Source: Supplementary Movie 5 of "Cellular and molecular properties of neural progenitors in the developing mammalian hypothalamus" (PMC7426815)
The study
The authors culture slices of embryonic mouse (E12.5) and fetal human (gestational week 7) hypothalamus, label scattered cells and film them, to learn which cells act as neural progenitors and how they behave.

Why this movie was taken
It follows a labelled cell in the mantle zone, the region outside the ventricular zone that lines the third ventricle. The slice is 300 µm thick and untreated apart from sparse infection with a CMV-GFP adenovirus about 24 h before filming. Green is GFP filling infected cells; it shows cell shape and does not report cell type. Single cropped panel, a maximum projection of a confocal stack. The printed clock is h:min, from 00:00 to 21:00, about 30 min per frame; 00:00 was set when the cell's shape was clearly visible. No scale bar is visible. The tissue is probably human, judging by the order in which the movies are cited, but the caption does not say; mouse is possible. The direction of the ventricle is not marked.

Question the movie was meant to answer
What do the shape, position and number of the labelled mantle zone cells do over time?

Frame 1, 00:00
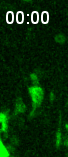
The developing hypothalamus grows outward from the third ventricle: radial glia in the ventricular zone divide at the lumen and send long fibres through the wall, and their daughters move into the mantle zone, where many become neurons. In neocortex, some progenitors leave the ventricular lining yet keep dividing, and outer radial glia typically jump their soma along a process just before cytokinesis. This slice tests whether mantle cells here do likewise or only migrate and differentiate. GFP fills the cytoplasm of scattered infected cells, so it reveals shape and any division, but not whether a cell is a progenitor or a young neuron.

At the start, the central cell looks like an interphase cell with a polarised shape. Its broad soma narrows into a tapering process at one end, while a short, fainter extension at the other leads to a small swelling, which could be part of the same cell or a neighbour overlapping in projection. The soma is not rounded as in mitosis. This form would suit a radial-glia-like progenitor or a migrating neuron, and one frame cannot separate them. Nearby, a slender cell carries a thin process along roughly the same axis, probably reflecting radial organisation, although the ventricle's direction is unknown.

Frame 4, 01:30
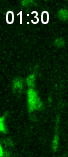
The central cell is reshaping its cytoplasm while its soma stays in place. The tapering process present for the first half hour shortens and fades into a faint remnant. At the opposite end, the swelling broadens, its link to the soma thickens, and by 01:30 a faint, thin process extends beyond it. Because the swelling and soma stay joined and shift together, they are now more likely parts of one cell, although overlap remains possible. The cell is probably rebuilding its actin and microtubules to favour the swollen end. Such a dilation precedes nuclear movement in many migrating neurons, but outer radial glia also remodel their processes. The soma's shift, about a quarter of its length, is close to its neighbours' drift, so there is no translocation yet, nor rounding or division.

Meanwhile, a dimmer, rounded cell beside it advances about two of its own diameters in two steps separated by a pause, and another crosses the upper tissue sideways. Mantle cells are therefore motile here, whether as young neurons or perhaps microglia.

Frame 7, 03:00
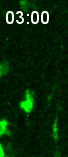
The central cell abandons the end it had been building up and pulls its cytoplasm back into the soma. Until 02:30 the swelling stays joined to the soma by a broad neck and carries a thin, bending process. By 03:00 both are gone, leaving a short stub on a compact, much brighter soma, while a fine process persists at the opposite end. Neighbours do not brighten as much, and the soma now carries at least a sixth more total GFP than the soma without its swelling did at 02:30, so the swelling's contents have probably been drawn in, perhaps by actomyosin contraction. This weakens my suggestion that the dilation was preparing nuclear movement: the soma has not entered it. A swelling cell that left the imaged volume is less likely but possible. The contraction could precede mitosis or a change of polarity; the soma is still angular and single, so division is not shown.

The slender neighbour's soma advances behind its leading process, as migrating neurons do. The dim cell briefly spreads a ragged edge, then carries on at much the same pace and reaches the margin of the view by 03:00; a young neuron or microglia could do this.

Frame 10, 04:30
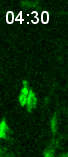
The central cell has most likely divided, so this mantle cell was a cycling progenitor rather than a postmitotic neuron. Its contracted soma becomes a fuller oval by 03:30, and by 04:00 a dark cleft separates two similar-sized bodies. Each carries half of the summed GFP, to within a few per cent, and together they hold about as much as the parent with its swelling did before contracting. Division of one cytoplasm predicts this; two overlapping cells moving apart would match so closely only by chance. The bodies look dimmer than the soma at 03:00 probably because their cytoplasm has spread out again. The pull-back at 03:00 now reads best as mitotic rounding; the cell never appears as a smooth sphere, but that stage can pass between half-hour frames.

The cleft runs along the axis of the old processes, so the daughters lie side by side. One stays joined to the stub left at the former swollen end; the other tapers at the opposite end by 04:30. Unequal inheritance of a process does not itself show different fates: in human cortex it did not predict them [PMC11098750]. The soma shifted by less than half its length before splitting, unlike typical cortical outer radial glia, which jump at least one cell diameter [PMC7467727]. Process withdrawal without a jump also suits intermediate progenitors, which in mouse cortex retract the apical process before mitosis [PMC2398773]. GFP shows neither chromosomes nor membrane, so mitotic stages and final abscission remain unseen.

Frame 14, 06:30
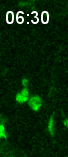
The two daughters now behave as separate cells, which strengthens the division reading. By 05:00 the process-free daughter has slid about a quarter of a soma length along its sister, and the cleft has widened, so abscission has probably finished, although a thin midbody bridge could escape detection. It then swings back beside its sister without moving farther off: the distance between their centres hardly changes from 05:00 to 06:30, and the two remain nearly touching.

Both bodies change from narrow ovals to broader, rounder somata, probably as nuclei re-expand and the cortex relaxes in early G1; turning of flattened cells could add to this. The process-bearing daughter keeps its short process, whose tip swells into a small knob, while its soma bulges to one side. The other remains round, with no clear process by 06:30. This morphological asymmetry has lasted two hours, but GFP cannot say whether either sister is a progenitor or a neuron.

Meanwhile, a dimmer cell migrates past the slender neighbour, quickly until 05:30 and then more slowly along the edge of the view, so the daughters' staying put probably reflects their own state rather than impassable tissue.

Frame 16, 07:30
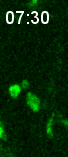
The process-bearing daughter drops its old polarity and starts to migrate, while its sister stays put and elongates. By 07:00 the first daughter has drawn the bulge beneath its process into a rounder soma, and no neck to the knob is visible. In the next half hour it moves about 0.7 of a soma length away from its sister, with GFP thickest at its front and dimming toward the rear, probably because cytoplasm leads the nucleus. This burst, over three hours after the split, makes lasting abscission very likely and is too late to be a pre-mitotic jump.

The knob barely moves and keeps its total GFP as the soma passes beside it, so it was not a leading swelling and its contents were not drawn into the cell. Having formed at the process tip, it is most likely a severed process remnant, or a swelling still joined by an undetectably thin thread; a separate cell is less likely.

The sister forms a small blunt projection facing the knob, probably early repolarisation. The daughters now differ in motility, but this does not establish different fates.

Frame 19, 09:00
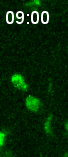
The process-bearing daughter changes course rather than continuing its burst, and its sister loses the polarity it had begun to show. By 08:00 the first daughter has turned toward the knob, which barely moves, and its soma touches it. It pauses until 08:30, then shifts about a third of a soma length away from its sister by 09:00, with GFP still thickest at the leading side. What looks like a tapered rear at 09:00 is probably the knob itself: it lies within half a knob's width or so of its earlier place and holds about the same total GFP. The soma has thus slid past the knob while remaining in contact. An adhesive link or an undetectably thin thread could hold the two together; simple overlap in projection is possible.

The sister withdraws its blunt projection by 08:00 and its opposite tapered end by 08:30, becoming broad, round and evenly dim. It does not brighten as the parent did on contracting, so this is probably interphase relaxation, not mitotic rounding. Its earlier projection was therefore transient, not lasting repolarisation. Two cells remain, still differing in motility, with fate unresolved.

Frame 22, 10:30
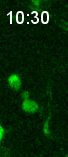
The process-bearing daughter and the knob part company, while the daughter's soma nearly stalls. The tapered end at 09:00 resolves into the knob on a narrow neck by 09:30. At 10:00 the knob is round, dimmer than the soma and visibly separate, and by 10:30 it meets the sister, apparently joined by a short neck. Its total GFP stays near the value it had at the process tip at 06:30, so this is probably the same body coming free again rather than new cytoplasm shed from the rear. The daughter settles into a compact oval with GFP still thickest on the side away from its sister, so it keeps its polarity with little net advance.

The knob may be a released piece of the old process, a swelling on an undetectably thin thread, or a small separate cell. It has moved about its own width toward the sister, so it is not a fixed anchor. The sister widens and moves slightly, so its apparent neck could be a new protrusion, contact with the knob, or simple overlap; GFP cannot show transfer or fusion.

The knob holds only about a fifth of either daughter's GFP and no rounding preceded it, so this is not a second division.

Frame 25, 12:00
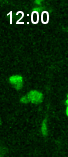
The sister, until now the quieter daughter, begins to shift position, while the process-bearing daughter stays polarised but makes little headway. By 11:00 the sister has rounded and slid about half a soma length from the knob. It then turns, lengthens with a short, faint tail at 11:30, and by 12:00 has moved alongside the knob and broadened again. Its elongation and trailing tail suggest brief, probably actomyosin-driven movement, so the earlier difference in motility between the daughters was at least partly one of timing and is weaker evidence for different fates.

The clear gap at 11:00 argues that the apparent neck at 10:30 was contact or overlap; the renewed join at 12:00 may be the same. The knob hardly moves after 11:00 and keeps its GFP, so it is probably membrane-enclosed, whether a shed fragment, a swelling on an undetectable thread or a small cell.

The first daughter concentrates GFP in a broad cap away from its sister, above a dim, narrow rear. Neither daughter divides.

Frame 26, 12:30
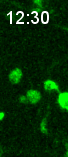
The process-bearing daughter completes a short step away from its sister. The dim, narrow rear it had at 12:00 is gone by 12:30, its front has advanced about 0.4 of a soma length, and its GFP cap has weakened by about a third as the cell fills out into an oval. Its rear was probably drawn in by actomyosin as the nucleus and remaining cytoplasm caught up with the front, so this looks like stop-and-go migration. It does not brighten as the parent did before dividing. The sister rounds up almost in place, with the smaller, dimmer knob still beside it.

A much brighter cell, just visible at the margin at 12:00, pushes in with its large soma joined by a thin neck to a smaller body with dark pits. The two may be one cell with a dilated leading process, or two cells in contact. The pits could be vacuoles or other GFP-excluding organelles, so a migrating neuron or a microglia-like phagocyte is possible. Since the newcomer arrives from outside the view, it is not evidence of another division by either daughter.

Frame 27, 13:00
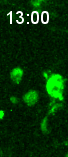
The bright newcomer is migrating by pulling its soma forward into the dilation ahead of it. By 13:00 the neck is gone and one large, pitted oval covers the smaller body's former place, its centre at least 0.6 of a soma length on, with a short process in front and a stub behind. This favours one cell over two in contact. Many migrating neurons move this way: the leading process swells, then actomyosin and microtubules bring the nucleus up. An amoeboid phagocyte flowing into a protrusion could look similar, and its saturated GFP hides the nucleus. A faint curved strand now lies between its rear and the slender neighbour; either cell could own it.

The process-bearing daughter again concentrates GFP at its front above a tapered rear, probably readying another step, but barely advances. The knob moves over half a soma length away from the sister, leaving a clear gap, so their join was contact or overlap, not fusion. This independent movement suits a small motile cell or a swelling on an unseen thread better than an inert fragment. Neither daughter divides.

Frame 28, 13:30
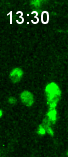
The bright newcomer turns and pours its cytoplasm into a new thick extension, stretching to about twice its length in half an hour. Its former front process is gone, the rounded end has drawn back about a third of a soma length, and a neck now leads to a second swelling and a forked tip. I called that lost process the front at 13:00; it was transient, and the cell now extends from the other end.

The extension follows the route of the faint strand, so the strand was probably its thin advance process, now widened and filled. One prong of the fork lies over the slender neighbour, which can no longer be told apart from the newcomer in projection. A branched, swollen leading process suits a migrating neuron, but the fast reversal and pitted cytoplasm also fit a microglia-like phagocyte.

The process-bearing daughter rounds its tapered rear but keeps its GFP cap and barely advances. Its sister shifts about a quarter of a soma length toward the still-separate knob. Neither divides.

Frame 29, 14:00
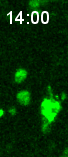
The bright newcomer hauls its soma about two-thirds of a soma length into the extension it built by 13:30, its second such cycle. The neck, second swelling and old rear are now gathered into one broad body, leaving a thin, beaded trailing process and a dimmer, mostly unbranched process ahead. Extension followed by soma advance suits neuronal-type migration driven by actomyosin and microtubules. Yet the fork has collapsed, and the angular body with a persistent GFP-poor pit still allows a microglia-like phagocyte. The dim front process lies where the slender neighbour was at 13:00, so much of it may be that cell. Specks near the old rear may be retraction remnants or previously hidden cells.

The GFP cap of the process-bearing daughter weakens to about half; it becomes a tilted oval and shifts sideways by about a quarter of a soma length, so the cap seen at 13:30 did not lead to a forward step. Its sister shifts slightly the other way. The knob moves about two-thirds of a soma length, away from both daughters, further favouring a small motile cell over an inert fragment, though an unseen thread remains possible. Neither daughter divides.

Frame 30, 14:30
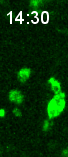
The bright newcomer reverses again, filling what had been its thin trailing process until it is a thick arm over half a soma long, while its soma backs away from the dim process I had called its front. That process stays almost in place and is now separated from the soma by a dim gap, so much of it was probably the slender neighbour rather than a leading process. Ring-like, GFP-poor spaces sit in the arm and its neck, resembling vacuoles or phagosomes. With three directional changes since 13:00, a microglia-like phagocyte now seems more likely than a neuron migrating with a stable leading process, but GFP cannot identify it.

The process-bearing daughter rebuilds a GFP cap on the side away from its sister, above a dim rear, yet moves only about a quarter of a soma length. Its sister slides about half a soma length the opposite way, while the knob moves beneath it, against its direction; these opposed movements rule out simple tissue drift. Neither daughter divides.

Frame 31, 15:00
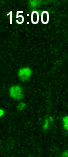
The bright newcomer appears to abandon its thick arm and move off through the mantle within half an hour. By 15:00 its arm and soma have gone, while a bright, partly visible body about one soma length away at the margin is probably the same cell, now leaving the view. Such rapid retraction and another change of direction further favour a microglia-like phagocyte, although a migrating neuron or movement out of the imaged depth remains possible. In other work, microglia form phagocytic cups in slices of embryonic mouse hypothalamus [PMC8894877], so a phagocyte is plausible here.

The slender neighbour is uncovered where it stood before the newcomer crossed it. Its brighter part lies close to its position at 12:30 and 13:00 with about the same total GFP, so it was overlapped or brushed past, not engulfed or pushed away. A small speck now sits beside it, either a side branch or debris left by the newcomer.

The process-bearing daughter rounds slightly but keeps its GFP cap and barely moves. Its sister slides about a quarter of a soma length back toward it, and the knob follows independently, by about its own width. Neither daughter divides.

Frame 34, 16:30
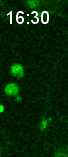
The two daughters now move the same way through the mantle, and the smaller knob behaves as if held to the sister. From 15:00 to 16:30 the process-bearing daughter shifts mostly sideways by about half a soma length. At 15:30 and 16:00 its GFP-rich side tilts somewhat in that direction but still faces mainly away from its sister, so cap and movement agree only in part. The sister moves less, about 0.3 of a soma length. The first daughter's shift exceeds that of its neighbours, but some of the sister's may be tissue drift.

The sister elongates toward the knob at 15:30, tapers into it at 16:00, then rounds up with a narrow gap between them at 16:30. The knob follows it almost in step over the last half hour. This revives a thin tether or adhesive contact and weakens my case for an independently motile cell, though overlap remains possible.

The newcomer is out of view by 15:30, while the slender neighbour it had crossed stays in place. Neither daughter divides, about 12 hours after their birth.

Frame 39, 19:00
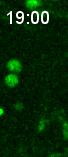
The two daughters draw closer again because the sister is now the faster cell. From 16:30 to 19:00 it advances about 0.6 of a soma length, in steps that start and stop, while the process-bearing daughter moves about half as far in the same general direction. They end almost touching, so this looks like short-range migration, although one sister following or adhering to the other cannot be excluded. The process-bearing daughter's GFP-poor rear tapers at 17:30 and 18:30 and rounds at 18:00, probably as repeated rear retraction; by 19:00 its GFP is more even.

The knob parts from the sister by 17:00, moves up toward it again at 18:30 without regaining contact, and retreats by 19:00. Its GFP has fallen by roughly a third since 15:30, while the sister's shows no matching rise, so the frames give no sign of fusion with her; loss of depth or leakage could explain it. This weakens the steady tether I revived at 16:30. A small motile cell or a swelling on an unseen flexible thread fits better, though changes in depth could contribute.

A faint, branched cell enters at the margin. Both daughters remain single, with no mitotic contraction or division, about 15 hours after their birth.

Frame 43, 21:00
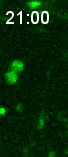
The daughters end the movie in contact or overlapping, still two cells about 17 hours after their birth. The process-bearing daughter steps about half a soma length away by 19:30, reverses most of that step by 20:00 and settles toward its sister by 20:30, when their outlines begin to merge. Its sister then closes the last of the gap with a small step of its own. A GFP-rich side faces away from the sister at 20:00 and 21:00 while the cell moves back toward her, so the cap again fails to predict single steps. Over longer times it does better: since 07:00 both daughters have gone about two soma lengths in the same general direction, the side to which the first daughter's cap mostly pointed, and perhaps 1.5-2 after allowing for drift. Adhesion may hold them together, but chance contact or overlap in depth is possible.

The dim knob barely moves, and the faint branched cell at the margin fades or leaves.

The movie therefore supports one mantle-zone division without a large preceding soma jump, then meandering movement with a modest net advance. Neither daughter divides again, but progenitor cycles can exceed 17 hours (cultured human neural progenitors spent a median of 29 hours in G1 alone [PMC9548376]), so cell-cycle exit and neuronal fate remain unproven.

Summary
In the developing hypothalamus, progenitors supply cells to the mantle zone, and some may keep dividing there. GFP filled scattered cells, showing their shape but not their type. The central cell began polarised (00:00), retracted and rebuilt its processes, then drew its cytoplasm into a compact, brighter soma at 03:00, probably mitotic rounding. By 04:00 it had most likely divided into two similar-sized daughters, each with half of the GFP, without a large preceding soma jump. The cleft widened by 05:00 and the daughters broadened by 06:30, with one keeping a short process.

That daughter moved about 0.7 of a soma length at 07:00–07:30, leaving the knob at its process tip as a small separate-looking body; its sister became clearly mobile after 10:30. Both then moved in short, often reversed steps, yet each ended about two soma lengths, in the same general direction, from its 07:00 position. The first daughter's GFP-rich cap faced mostly that way but often failed to predict single steps. Actomyosin probably drives these movements, but was not imaged. A much brighter, pitted cell crossed nearby from 12:30 to 15:00, reversing repeatedly and leaving the slender neighbour it covered in place. The daughters ended touching or overlapping at 21:00, without a second division in about 17 hours.

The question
The labelled mantle cell withdraws its processes, contracts and becomes two cells; the daughters then round, repolarise and wander with a modest net advance. The movie answers clearly for shape and position and, with slight doubt, for number. Frames from 03:00 to 05:00 show the contraction, cleft and widening gap; the equal halves of GFP support division; 06:30, 12:30 and 21:00 show two lasting bodies. Chance overlap of two cells before 04:00 is unlikely but not excluded, because GFP shows no chromosomes. As to what this means, the answer is partial: the parent was probably a cycling progenitor. Process withdrawal without a jump suits an intermediate-type progenitor, which in mouse cortex retracts its apical process before mitosis [PMC2398773], better than a typical cortical outer radial glial cell [PMC7467727], but its class, the daughters' fates and direction relative to the ventricle remain unknown. One cell cannot show how common this is.

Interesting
First, the daughters separate, travel the same way and meet again by 21:00. This could mean sister adhesion, a shared cue or limited dispersal; multipolar young neurons in neocortex also move erratically [PMC4231986]. Confidence is high for the approach, moderate for the shared direction, low for adhesion. Membrane-labelled clones, N-cadherin blockade and comparison with unrelated pairs would test it.

Second, the process-bearing daughter moves about three hours before its sister and holds a GFP cap on the side away from her. Unequal process inheritance might delay or bias polarity without implying different fates; in human cortex it did not predict fate [PMC11098750]. Confidence is moderate for the timing, low for cause. Centrosome and nuclear reporters, followed by SOX2, Ki67 and HuC/D staining of tracked sisters, would test this.

Third, the bright newcomer has GFP-poor pits and reverses several times within two hours, suggesting a microglia-like phagocyte surveying the mantle; microglia form phagocytic cups in embryonic mouse hypothalamic slices [PMC8894877], but a migrating neuron remains possible. Confidence is low to moderate. IBA1 and doublecortin staining, with a lysosomal dye during filming, would distinguish them, and microglial depletion could test effects on nearby progenitors.

